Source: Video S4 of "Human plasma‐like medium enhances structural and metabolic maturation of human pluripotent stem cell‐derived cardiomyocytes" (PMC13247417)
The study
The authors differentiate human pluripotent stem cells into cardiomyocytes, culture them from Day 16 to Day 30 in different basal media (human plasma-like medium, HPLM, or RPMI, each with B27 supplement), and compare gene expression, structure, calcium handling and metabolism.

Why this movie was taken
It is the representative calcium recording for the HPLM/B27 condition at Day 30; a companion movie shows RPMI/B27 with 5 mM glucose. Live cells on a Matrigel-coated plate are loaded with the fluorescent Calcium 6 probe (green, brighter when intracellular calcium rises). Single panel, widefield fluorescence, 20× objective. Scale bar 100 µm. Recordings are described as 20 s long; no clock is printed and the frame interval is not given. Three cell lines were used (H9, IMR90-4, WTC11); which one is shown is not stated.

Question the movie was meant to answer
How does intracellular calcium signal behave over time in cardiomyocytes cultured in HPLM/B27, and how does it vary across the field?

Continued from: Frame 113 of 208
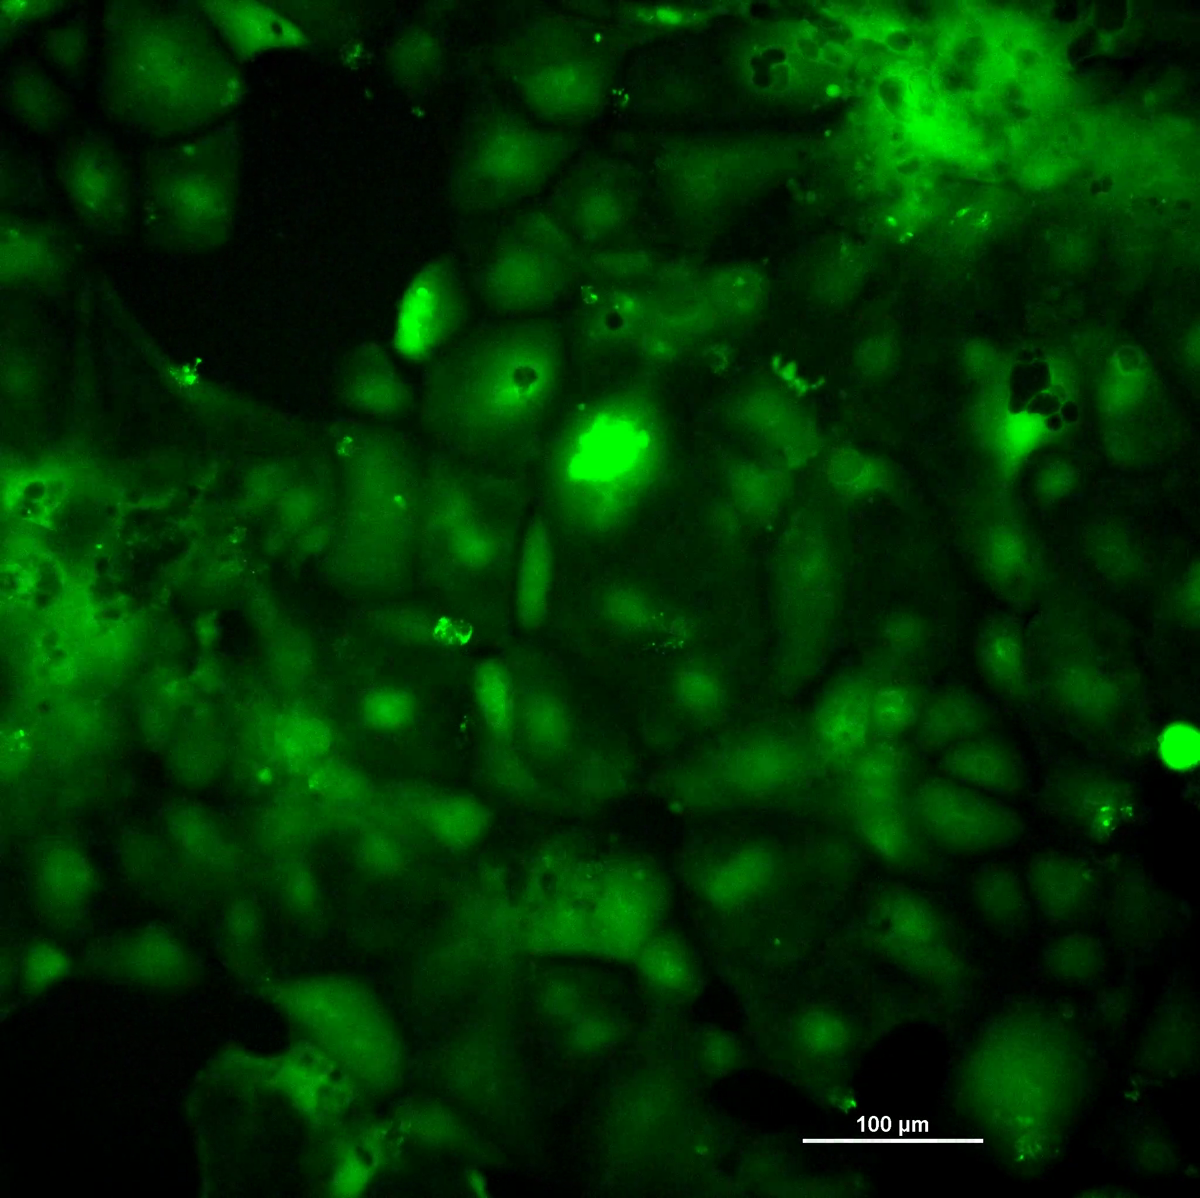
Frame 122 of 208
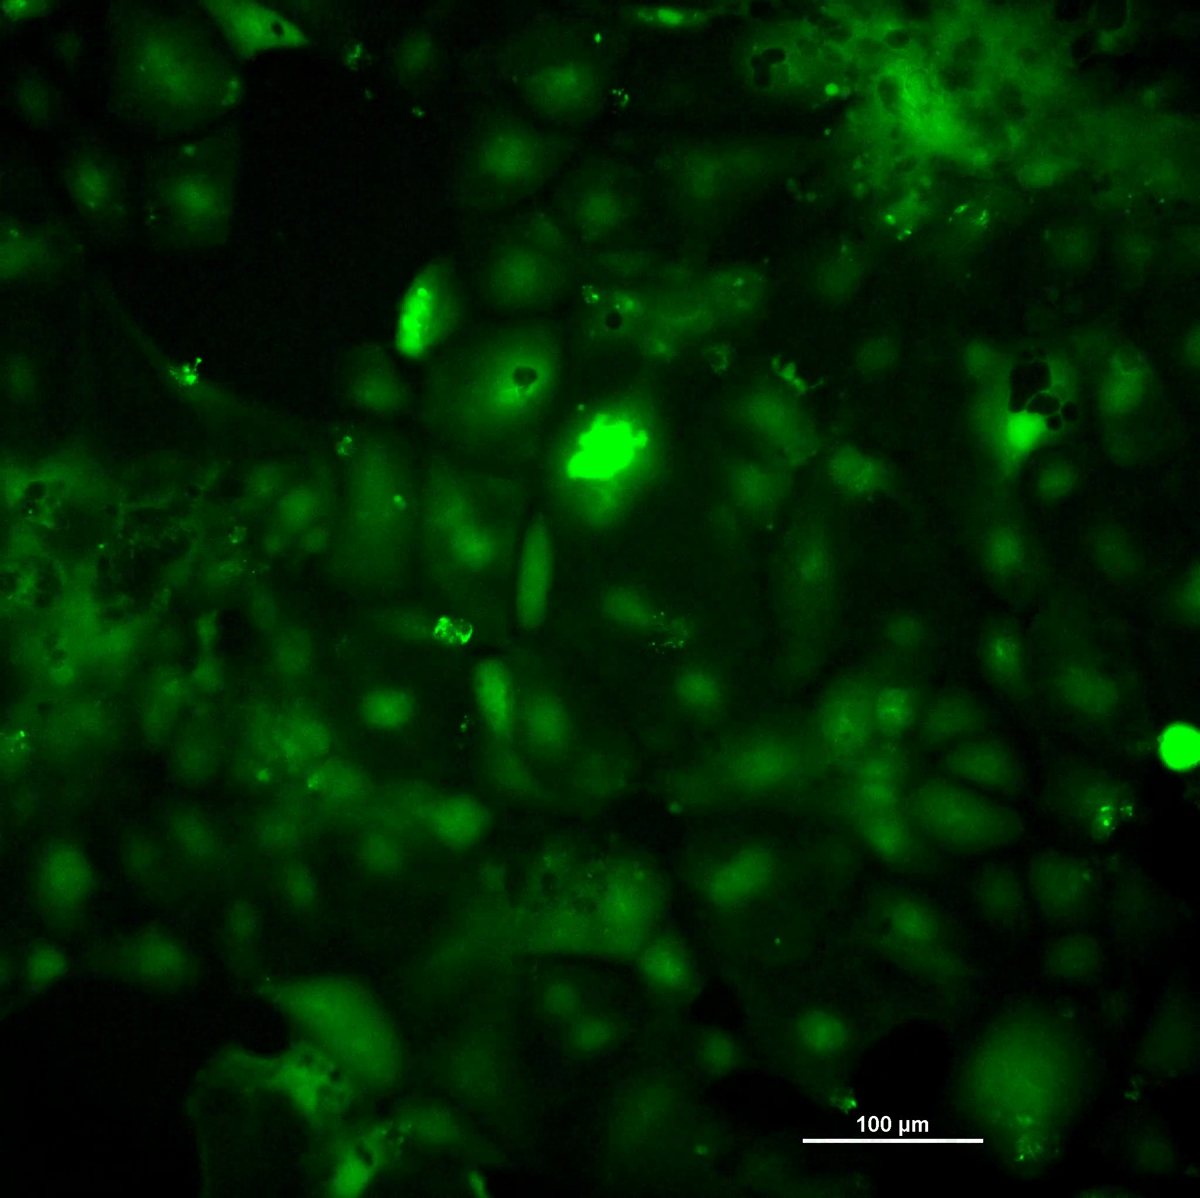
The cardiomyocytes clear the fifth beat's calcium and return towards diastole. Both clumps and the flat cells beyond the upper gap lose signal fastest up to about frame 116–117, then change little from 119 to 122. Recovery keeps the earlier fast-then-slow form, so removal by SERCA and the exchanger probably still matches release after five beats, with no early second rise.

In the small cell above the long flat cell, the round rim fades as calcium falls, and by 117–122 its interior is nearly as bright as the cytoplasm beside it. The interior hardly changes from 115 on; it is the cytoplasm that drops to meet it. So this does not show a nuclear pool draining late, and it fits a rounded body with steady light of its own better than an empty vacuole. Contraction shifting the cell through focus could also alter the rim.

The bright wedge beside the vacuoles shrinks towards a compact body, consistent with relaxation and less surrounding calcium light. The slender cell again stays nearly steady.

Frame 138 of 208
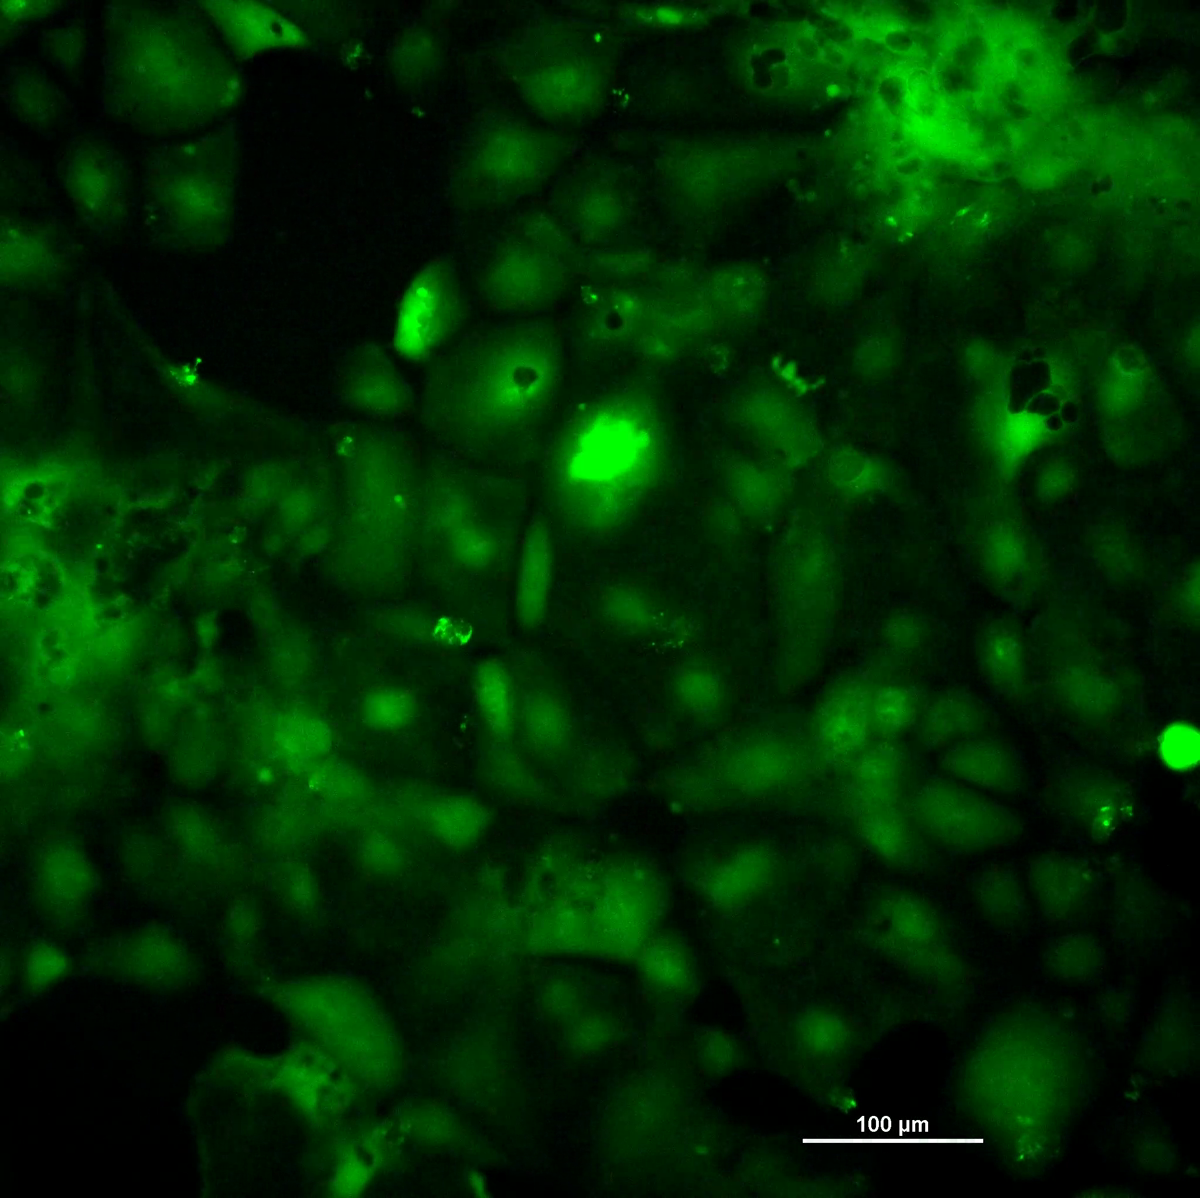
The cardiomyocytes fire a sixth shared transient, still on rhythm. Calcium stays diastolic through frame 133, rises across both clumps and the flat cells beyond the upper gap at 134, peaks at about 136 and has started to ebb by 138. The upstroke comes 25 frames after the fifth, so the pacemaker source, or pacing if used, holds its interval. The sixth response again recruits the same regions, suggesting that stores refill and coupling persists from beat to beat.

The small cell above the long flat cell repeats its dark-centred rim. Its interior brightens slightly with the cytoplasm at 134, then falls again through 138 and stays clearly darker than the brightest cytoplasm beside it. Calcium entering a nucleus late should make the interior climb after the cytoplasm, so this sequence gives no support for a delayed nuclear pool; blurred light from the beating cytoplasm could account for the small rise. The rim in the cell beside the vacuoles is partly visible at rest too, so it may be a different structure.

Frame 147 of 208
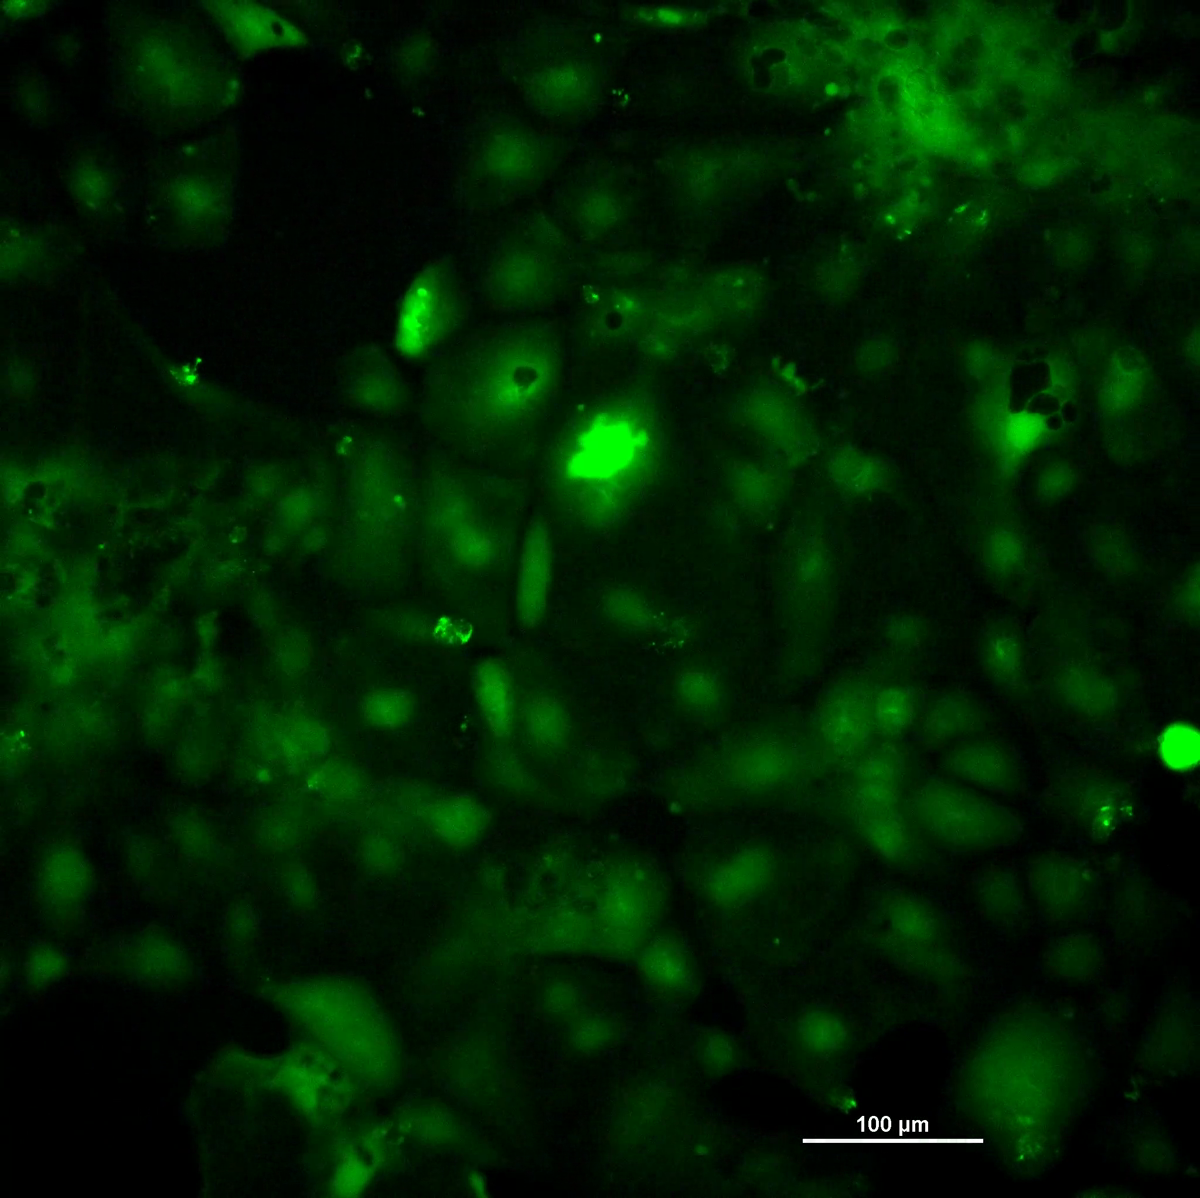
The cardiomyocytes clear the sixth beat's calcium and relax towards diastole. Both clumps lose signal fastest up to about frame 143, then change little from 144 to 147, with no early second rise. The curve keeps its fast-then-slow shape, so SERCA and the exchanger probably still match release after six beats.

In the large flat cells beyond the upper gap, the outer cytoplasm darkens while the centres stay visible, as after earlier beats. In the small cell above the long flat cell, the rim fades as its cytoplasm loses calcium, but the interior stays darker than the crescent of cytoplasm beside it through 147. The interior barely changes from about 140, so the fading contrast reflects cytoplasmic clearance. There is no sign here of a nuclear pool that empties late, and the bright centres of the flat cells still fit cell thickness and dye around the nucleus.

The wedge beside the vacuoles shrinks again, consistent with relaxation and fading calcium light. The slender cell stays nearly steady.

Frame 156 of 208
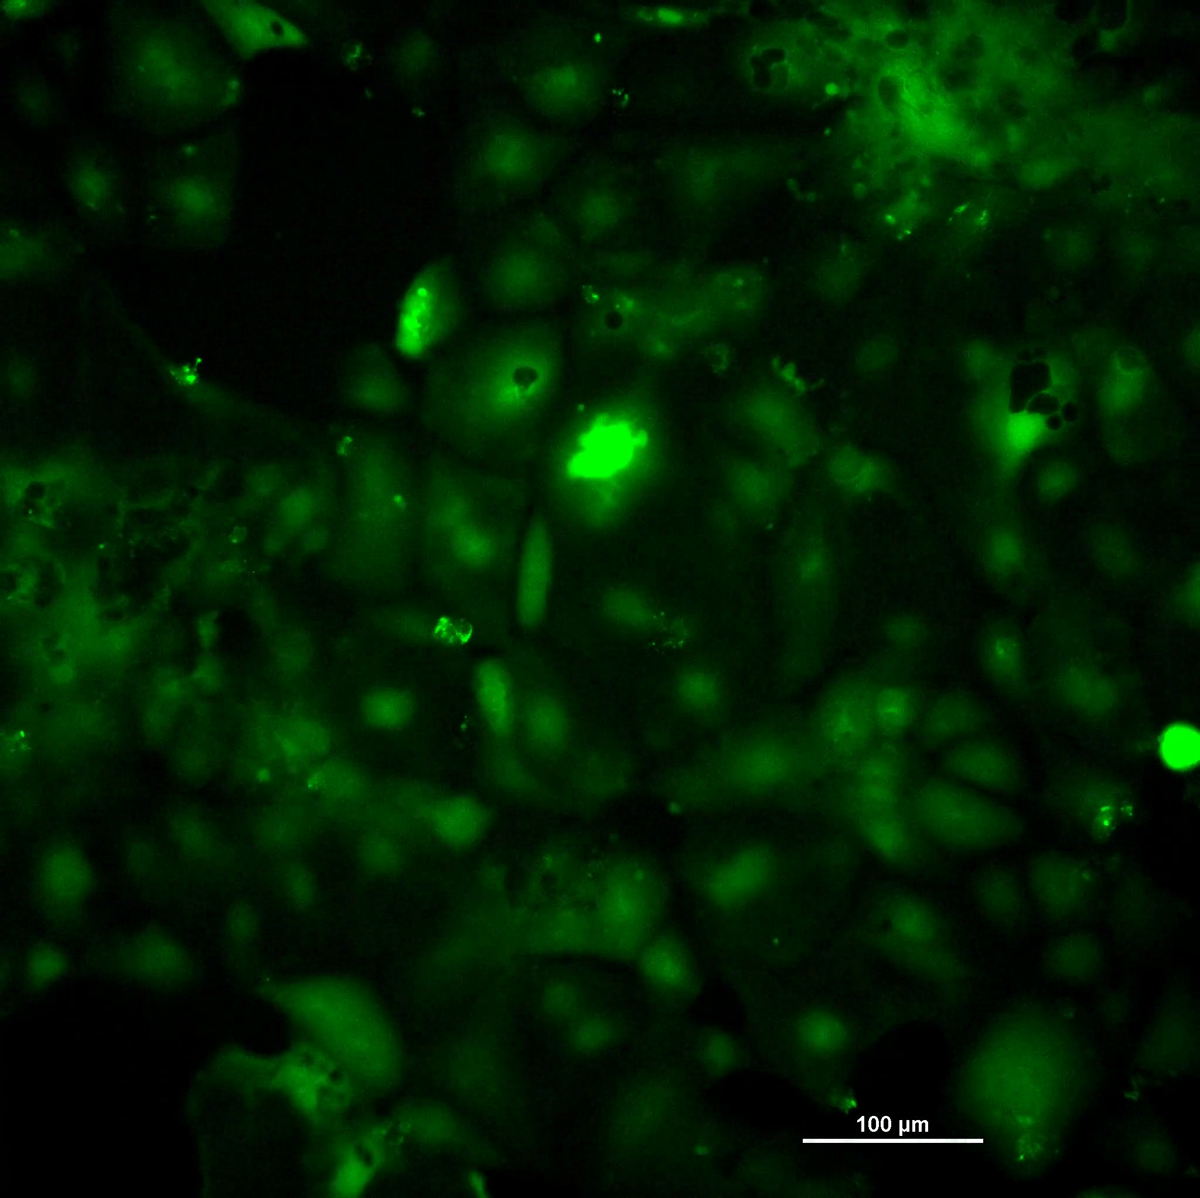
The cardiomyocytes stay in diastole throughout, with only a faint last loss of signal in the left-hand clump and the flat cells around it before calcium levels out. The resting phase is again free of early beats or visible waves, which suggests that the sarcoplasmic reticulum holds its refilled calcium without large spontaneous release. Sparks within single cells would be too small and brief to see here.

This rest also helps separate the sources of the bright cell centres. The centres of the flat cells remain visible, with little further fading, long after the cytoplasm has settled. Late-draining nuclear calcium should keep falling, so most of this remaining brightness is probably cell thickness and retained dye. Nuclear calcium does recover more slowly in other stem-cell-derived cardiomyocytes (PMC6466844), but widefield light cannot pick it out here.

The vacuolated cell also holds its relaxed shape, consistent with little active contraction. At the established rhythm, the seventh upstroke is due near frame 159–160.

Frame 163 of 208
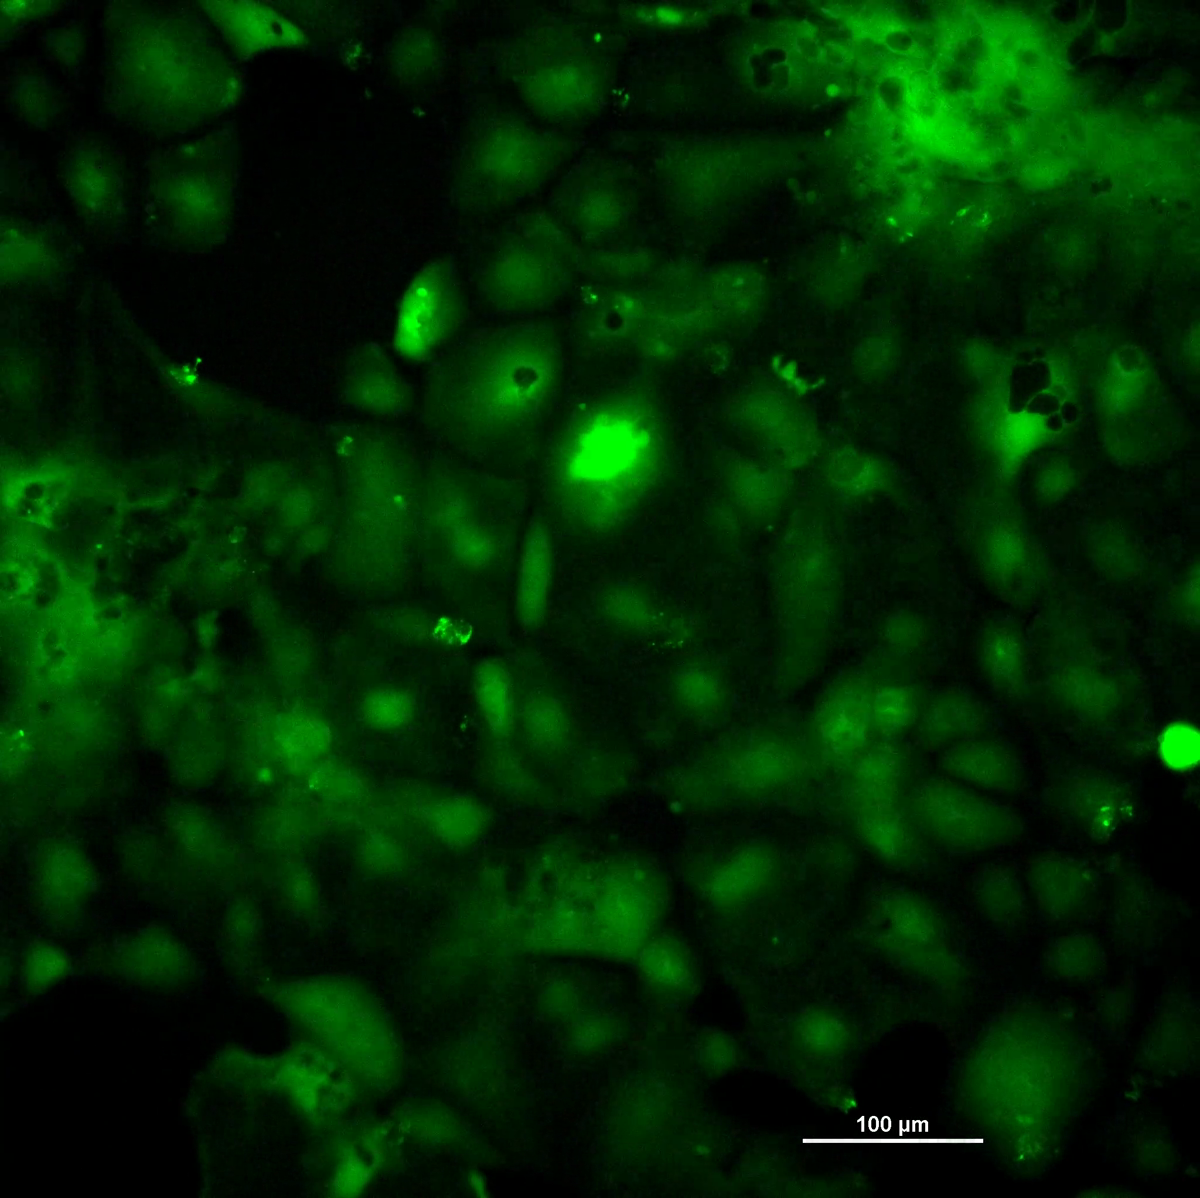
The cardiomyocytes fire a seventh shared transient on the predicted schedule. Calcium stays diastolic through frame 158, rises at 159, is highest around 161 and is falling by 163. The interval is again 25 frames, so the pacemaker source, or pacing if used, has held steady across the recording so far.

This onset was caught mid-rise, with every responding region already up. At 159 the upper-right clump has made about three-quarters of its rise and the left-hand clump about 60 per cent, and both are near peak by 161. The difference is small: a fraction of a frame's delay would produce it, and so would slower calcium release in the left-hand clump. It agrees with activation reaching the upper side first but does not prove it.

The small cell's dark-centred rim returns at 159–161. Its interior rises only slightly and falls again by 163, along with the cytoplasm, so delayed nuclear filling is again not seen. The vacuoles narrow with the upstroke and have nearly recovered by 163, consistent with contraction. The slender cell stays nearly steady.

